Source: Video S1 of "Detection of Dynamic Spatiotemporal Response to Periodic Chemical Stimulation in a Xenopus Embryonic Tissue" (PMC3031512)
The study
The authors cut animal cap (AC) explants from gastrula-stage (stage 10) Xenopus laevis embryos, place them in microfluidic channels, and use controlled streams of the hormone dexamethasone to study how cells in the tissue respond to stimulation patterned in space and time.

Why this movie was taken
It is a check on the health and behaviour of explants in the channel. Explants were first attached to the glass coverslip that forms the channel floor, then filmed by low-magnification time-lapse with a CCD camera on a dissecting stereoscope. The images are greyscale, with no fluorescent marker to read. Two panels are stacked, each showing one explant in a channel; the explants come from different frogs. The main channel is 1.5 mm wide. The movie covers about 10 h; no clock, scale bar or labels are visible in the frames supplied, and the frame interval is not given. The paper mentions no hormone treatment for this movie, and whether medium was flowing is not stated.

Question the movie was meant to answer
How do attached explants behave over several hours in the channel, and do their outline, area or position change?

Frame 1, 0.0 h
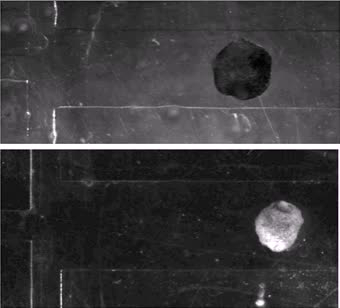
Each explant is an animal cap, the sheet of prospective ectoderm that roofs the blastocoel. In *Xenopus* it is known to have an outer pigmented epithelium, sealed by tight junctions, over looser deep cells held together by cadherins. The deep cells can grip fibronectin through integrins, so on a suitable substrate they crawl outward and intercalate, thinning and spreading the cap. Without one, the epithelium contracts around them and the cap rounds into a ball. Each cell carries its own yolk, so the tissue can live for many hours in simple saline. The movie tests which tendency wins in the channel: spreading, rounding, drifting off or falling apart.

At the start, both caps are compact and coherent, with nearly round, slightly angular outlines and no obvious shed cells around them. Taking the channel as 1.5 mm wide, the upper cap spans roughly 1.1 mm and the lower about 0.8 mm, so neither reaches the walls. The upper cap is dark and the lower pale, probably reflecting different pigmentation between clutches, though lighting could contribute. The lower cap has a small lump beside a shaded hollow at one margin, possibly a cut edge that is folded or still healing. Individual cells are not resolved, and one frame cannot show how firmly either cap adheres.

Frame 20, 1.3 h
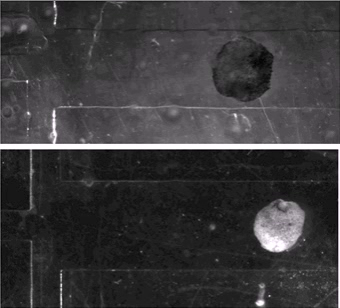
Both caps are spreading rather than rounding up. Each margin has advanced modestly around most of its circumference, enlarging the projected area by roughly 10–15%, while the centres have stayed put. Outward growth without drift fits tissue anchored to the coverslip. Marginal deep cells are probably crawling outward on integrin-based protrusions while cadherin contacts keep the sheet together. Early cap flattening or relaxation of the cut edge could contribute; cell division alone would not explain it, since these cells cleave with little growth.

The lower cap's angular corners smooth out, mostly within the first hour, as if its margin were evening out. Its lump persists, but the edge now extends around it, so the possible fold has not fully resolved. The upper cap pales and becomes more mottled while the empty channel beside it keeps the same brightness, so the paling belongs to the tissue: its pigmented surface is probably stretching and thinning. Neither cap fragments, which supports good early health.

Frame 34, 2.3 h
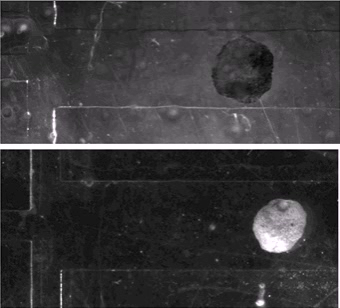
Both caps keep spreading in place at about the pace of the first hour or so: the lower gains roughly another 10% in projected area and the upper roughly 5–7%. Continued enlargement over a fixed centre favours sustained adhesion and marginal crawling over a brief relaxation after cutting, although flattening of the whole cap could still contribute.

Spreading is now less even around the edge. The lower cap advances most on its downstream-channel side, away from the junction, while the indented margin beside the lump fills into a smoother arc, mostly by 1.8 h. The lump remains, but the dark hollow beside it fades and it now sits further inside the edge, so the fold is probably flattening or healing as tissue extends around it. The upper cap gains chiefly across the channel and nears both walls, while its outline stays angular, suggesting that some marginal groups lead others. Neither cap visibly sheds cells, so cohesion still holds against the outward pull.

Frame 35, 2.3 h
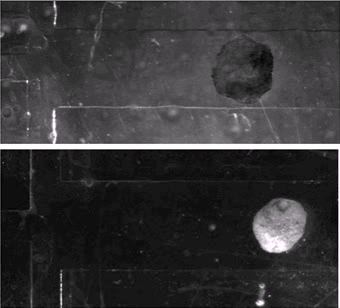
Neither cap visibly changes its behaviour over this very short interval: both stay attached, coherent and centred where they were. The lower cap's margin may have moved outward very slightly beside the lump and on the side away from the junction, where it was already advancing, but the shift is too small to separate from frame-to-frame variation. This near-stillness fits slow, continuous spreading, probably by marginal deep cells crawling, and shows no sudden contraction or detachment.

The lower cap looks slightly dimmer, but the empty channel around it darkens too, so this is a change in lighting or exposure and not in pigment or tissue thickness. That also weakens the earlier reading of the fading hollow as healing: shading still surrounds the lump, so the possible fold persists, and the smoother margin is the better evidence that tissue is extending around it.

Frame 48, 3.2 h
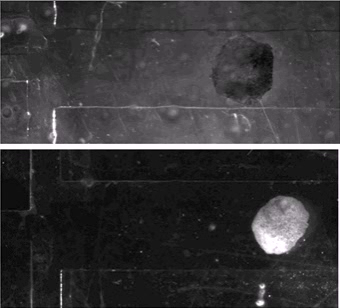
Both caps go on spreading, but each does so from only part of its rim. The lower cap gains roughly 10% in projected area, and its margin advances about twice as far on the downstream and lump sides as elsewhere, so the tissue is extending over a held base rather than sliding. The recorded picture refreshes only in occasional steps, so bursts and pauses within this interval cannot be judged.

The lower cap's leading side also becomes scalloped, with a small notch that appears by 2.6 h and persists. Neighbouring groups of marginal cells are probably advancing at different rates while still joined by cadherin contacts. The shaded hollow and dark spots fade as the surface becomes more evenly granular. The empty channel barely brightens meanwhile, so flattening of the fold is a likelier cause than lighting.

The upper cap gains perhaps 5–7%. Its darkest edge, on the downstream side, stays almost where it was, but a pale, ragged fringe appears at its rim beside one wall from about 2.6 h. Marginal cells with little pigment, perhaps deep cells, are probably creeping out there ahead of the pigmented epithelium, although single cells are not resolved.

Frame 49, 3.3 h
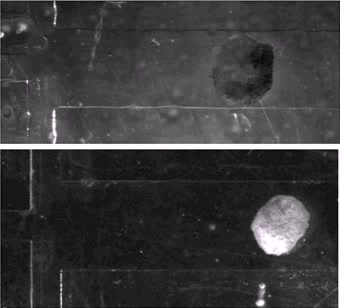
The lower cap probably keeps spreading while staying anchored. Its margin sits slightly farther out on many sides, including the edge opposite the lump, with a hint of advance toward the junction, which had lagged before. Its centre holds, so this is expansion and not drift. The gain is only a few percent in projected area, and brighter imaging could exaggerate it. The margin also looks a little more angular, with a small point on the junction side, and the notch on the far side persists. Locally advancing groups of marginal cells, still held together by cadherin contacts, could produce this shape.

The upper cap's dark downstream edge stays put. On the junction side a pale zone now lies outside the dark rim, at one shoulder of the cap, and the dark patches elsewhere stand out more. The empty channel keeps its brightness, so lighting does not account for this. The sudden look probably comes from the picture refreshing at this frame. The pale zone is better read as a stage in the cap's slow paling, either lightly pigmented cells extending past the pigmented epithelium or a thinned epithelial rim. Neither cap visibly retracts, detaches or breaks up.

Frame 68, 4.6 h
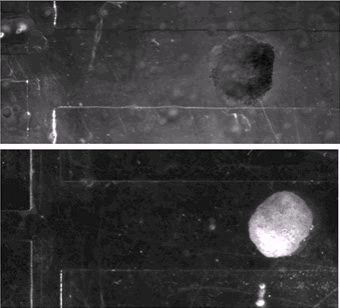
The lower cap is spreading strongly, and now nearly all round. Its projected area rises by roughly a quarter. The margin advances farthest on the downstream side and least opposite the lump, but moves out on every side, so more of the edge is probably now crawling. Radial intercalation of deep cells, known to thin and spread this tissue in the embryo (PMC4865533), could supply area behind the edge, but single cells are not resolved.

The junction-side point rounds off and the far-side notch largely fills, so lagging marginal groups have caught up. The dark mottling around the former lump also softens, consistent with the fold flattening. Small bright specks at the far margin, visible from 3.7 h, shift outward slightly with it; they could be a few loosened cells or adhering debris, and the sheet stays intact.

The upper cap gains roughly 5–7%, from a pale rim that bulges at the junction-side shoulder and thickens beside one wall. The dark boundary at that shoulder lies well inside the new rim and has, if anything, drawn back, while the dark downstream edge hardly moves. Lightly pigmented marginal cells are therefore probably advancing while the pigmented epithelium holds or retracts behind them.

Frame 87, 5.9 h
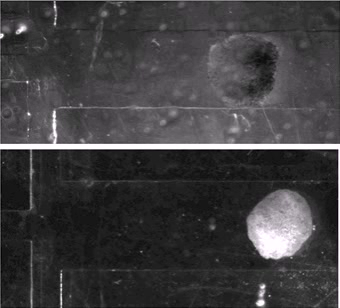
The upper cap spreads faster, because its dark downstream edge now moves after holding nearly still for some three hours. The cap gains roughly 10–15% in projected area, mostly along the channel, with most of the downstream advance after about 4.8 h and a smaller advance toward the junction. The formerly sharp, dark edge becomes ragged with a paler fringe, and the dark patch behind it breaks into mottling. Deep cells are probably crawling out from beneath the pigmented epithelium as it stretches, though single cells are not resolved. The junction-side half now looks paler than the empty channel, which does not brighten to match. Movement across the channel is slight; the nearby walls may limit it.

The lower cap keeps spreading but more slowly, gaining roughly 10%. It advances most toward the junction and on the junction side of the lump. Small scallops form on the edge opposite the lump, again suggesting uneven advance by neighbouring cell groups. Its far margin gains little overall, but the remaining concave flank fills in. The specks there now sit just outside the margin, so they could be loosened cells or debris rather than part of the intact sheet. Both caps remain anchored and coherent.

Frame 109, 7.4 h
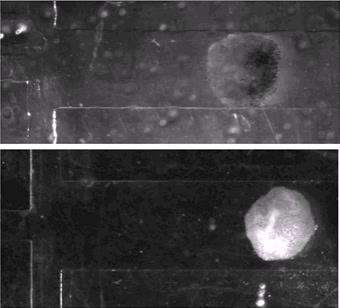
The lower cap keeps spreading on a held base, gaining roughly 10–15% in projected area and advancing on every side. The scallops on the edge opposite the lump merge into a nearly straight edge by about 6.6 h, so lagging marginal groups have probably caught up. The lump-side margin moves outward and becomes more angular, which suggests small differences in pace between neighbouring groups there. The far-side specks move outward with the margin, so they may be attached to it after all.

A bright streak appears across the lower cap between 6.2 and 6.4 h and then persists. It could be a surface ridge raised by uneven tension, or deep cells showing through a stretched epithelium, but it arrives complete between one picture and the next, so a changed reflection could also explain it.

The upper cap gains a little under 10%, mostly by advancing along the channel in both directions, and hardly widens toward the walls. Its dark patch shrinks and breaks into speckles, especially along the downstream rim, and the whole cap pales further against a steady channel. This fits the pigmented epithelium stretching or its cells parting. Both caps remain coherent.

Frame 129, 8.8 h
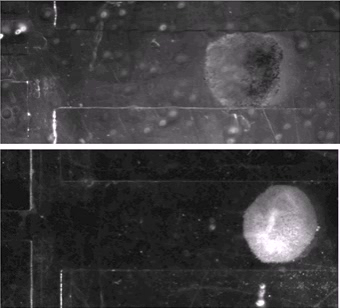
Both caps are still spreading from fixed centres late in the recording, so adhesion and outward movement have lasted almost nine hours. The lower cap gains roughly 10–15% in projected area, nearly equally on every side. It also becomes rounder: the angular lump-side margin broadens into a smooth arc and the straight edge opposite it begins to bow outward. Lagging marginal groups are probably catching up again, with cadherin contacts and tension along the sheet evening out the edge. The far-side specks keep pace with the margin, consistent with attached cells or debris being carried or pushed.

The bright streak stays in place near the cap's centre. Tissue there would move little in a cap spreading evenly, and a fixed reflection would not move at all, so its position does not tell a surface ridge from lighting.

The upper cap gains about 5%, mostly along the channel, with a small rounded bulge emerging at its downstream edge near one wall by 8.6 h. Its dark patch looks more speckled, as expected if pigmented cells are being stretched or spread apart. Neither cap retracts or fragments.

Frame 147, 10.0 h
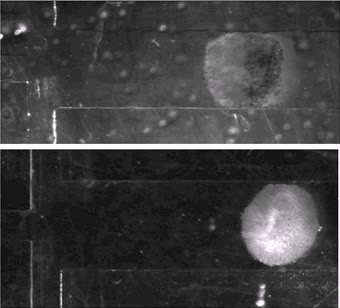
Both caps are still spreading from held positions at ten hours, so attachment lasts the whole recording and neither cap retracts, drifts or fragments. The lower cap gains roughly 10% in projected area, mostly after about 9.4 h. The nearly straight edge opposite the original lump gives way to an outward arc, and finely scalloped margins there and on the junction side suggest that groups of marginal cells are crawling while cell contacts keep the sheet whole. The lump-side edge moves least and flattens slightly; it now lies only about 50 µm from a channel wall, which may be limiting it. The far-side specks still travel with the margin.

The cap's brightest region dims and looks more granular from about 9.4 h. Thinning could contribute, but the whole cap dims in a few steps and fixed features of the channel dim slightly too, which favours at least a partial lighting change. The streak stays in place.

The upper cap gains only a few percent, mainly toward the junction. Its pigment patch looks paler and more diffuse, consistent with continued stretching. Strongly dark tissue has almost gone from the cap, although the channel around it is no brighter than at the start.

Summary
An animal cap on a surface it can grip is known to spread: deep cells pull outward through integrins, cadherins hold the sheet together, and the tissue thins behind its rim. Both caps behave this way here, although individual cells and molecules are not resolved. At 0 h they are compact. The lower cap grows about 2.7-fold in projected area over 10 h. Its rim advances at roughly 15–20 µm/h at first, about twice that between 2.3 and 4.6 h, and 20–30 µm/h afterwards. Lagging parts of the rim repeatedly catch up, so it ends nearly round. The upper cap also spreads throughout, to about 1.8 times its starting area. Its dark downstream edge holds almost still from about 1.3 to 4.8 h, but a pale rim creeps out beside one wall and on the junction side meanwhile; the dark edge then moves too, mainly along the channel. Its surface pales continually and breaks into speckles, probably as the pigmented epithelium stretches or parts and lightly pigmented deep cells show. Crawling and thinning are likely causes; growth is not.

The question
The attached explants stay alive-looking, coherent and anchored while spreading. Area rises in both, most in the lower cap; 0.0 and 10.0 h show this best. Outline changes too: the lower cap loses its angular corners, passes through a stage with a straight edge opposite the original lump (7.4 h) and then rounds off, while the upper becomes squarer as it approaches both walls (7.4 and 10.0 h). Position hardly changes, since opposite margins move apart around a nearly fixed centre (0.0, 3.3 and 10.0 h). The movie answers clearly for outline, area and position, but only partly for health: no retraction or break-up is visible, yet viability, cell movement and thickness are not measured. Two caps cannot show how typical this is.

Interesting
Walls may limit spreading. After 5.9 h the upper cap hardly widens across the channel but lengthens along it by roughly 15%; the lower cap's lump-side edge slows and flattens about 50 µm from a wall by 10.0 h. Moderately sure of the pattern, less of contact. Compare wider channels and image the rim by confocal microscopy.

A pale rim advances past the upper cap's pigmented edge. From about 2.6 h tissue creeps out while the dark boundary holds, or even draws back at the junction-side shoulder (4.6 h). Deep cells may be crawling out from under a tense epithelium, or the epithelial rim may be thinning. Fairly sure that the two boundaries part, unsure which layer is which. Label epithelium and deep cells separately, and lower myosin activity in the epithelium.

Pigment stays concentrated in the upper cap's downstream half while the other half ends paler than the empty channel. The channel itself does not brighten, so this is mostly real, although small exposure shifts occur. The cap may have been cut from unevenly pigmented ectoderm, the epithelium may stretch unequally, or deep cells may be exposed. Sure of the paling, unsure of its cause. Track pigmented cells individually under constant lighting.

Spreading outlasts its counterpart in the embryo. There, this tissue thins and expands between stages 8 and 11.5 (PMC4865533), so a cap cut at stage 10 would probably reach that end point within several hours, depending on temperature, yet both caps still spread at 10 h. Crawling at the rim may continue after intercalation ends. Sure of the continued spreading, unsure of the explanation. Measure cap thickness over time, with and without fibronectin on the glass.

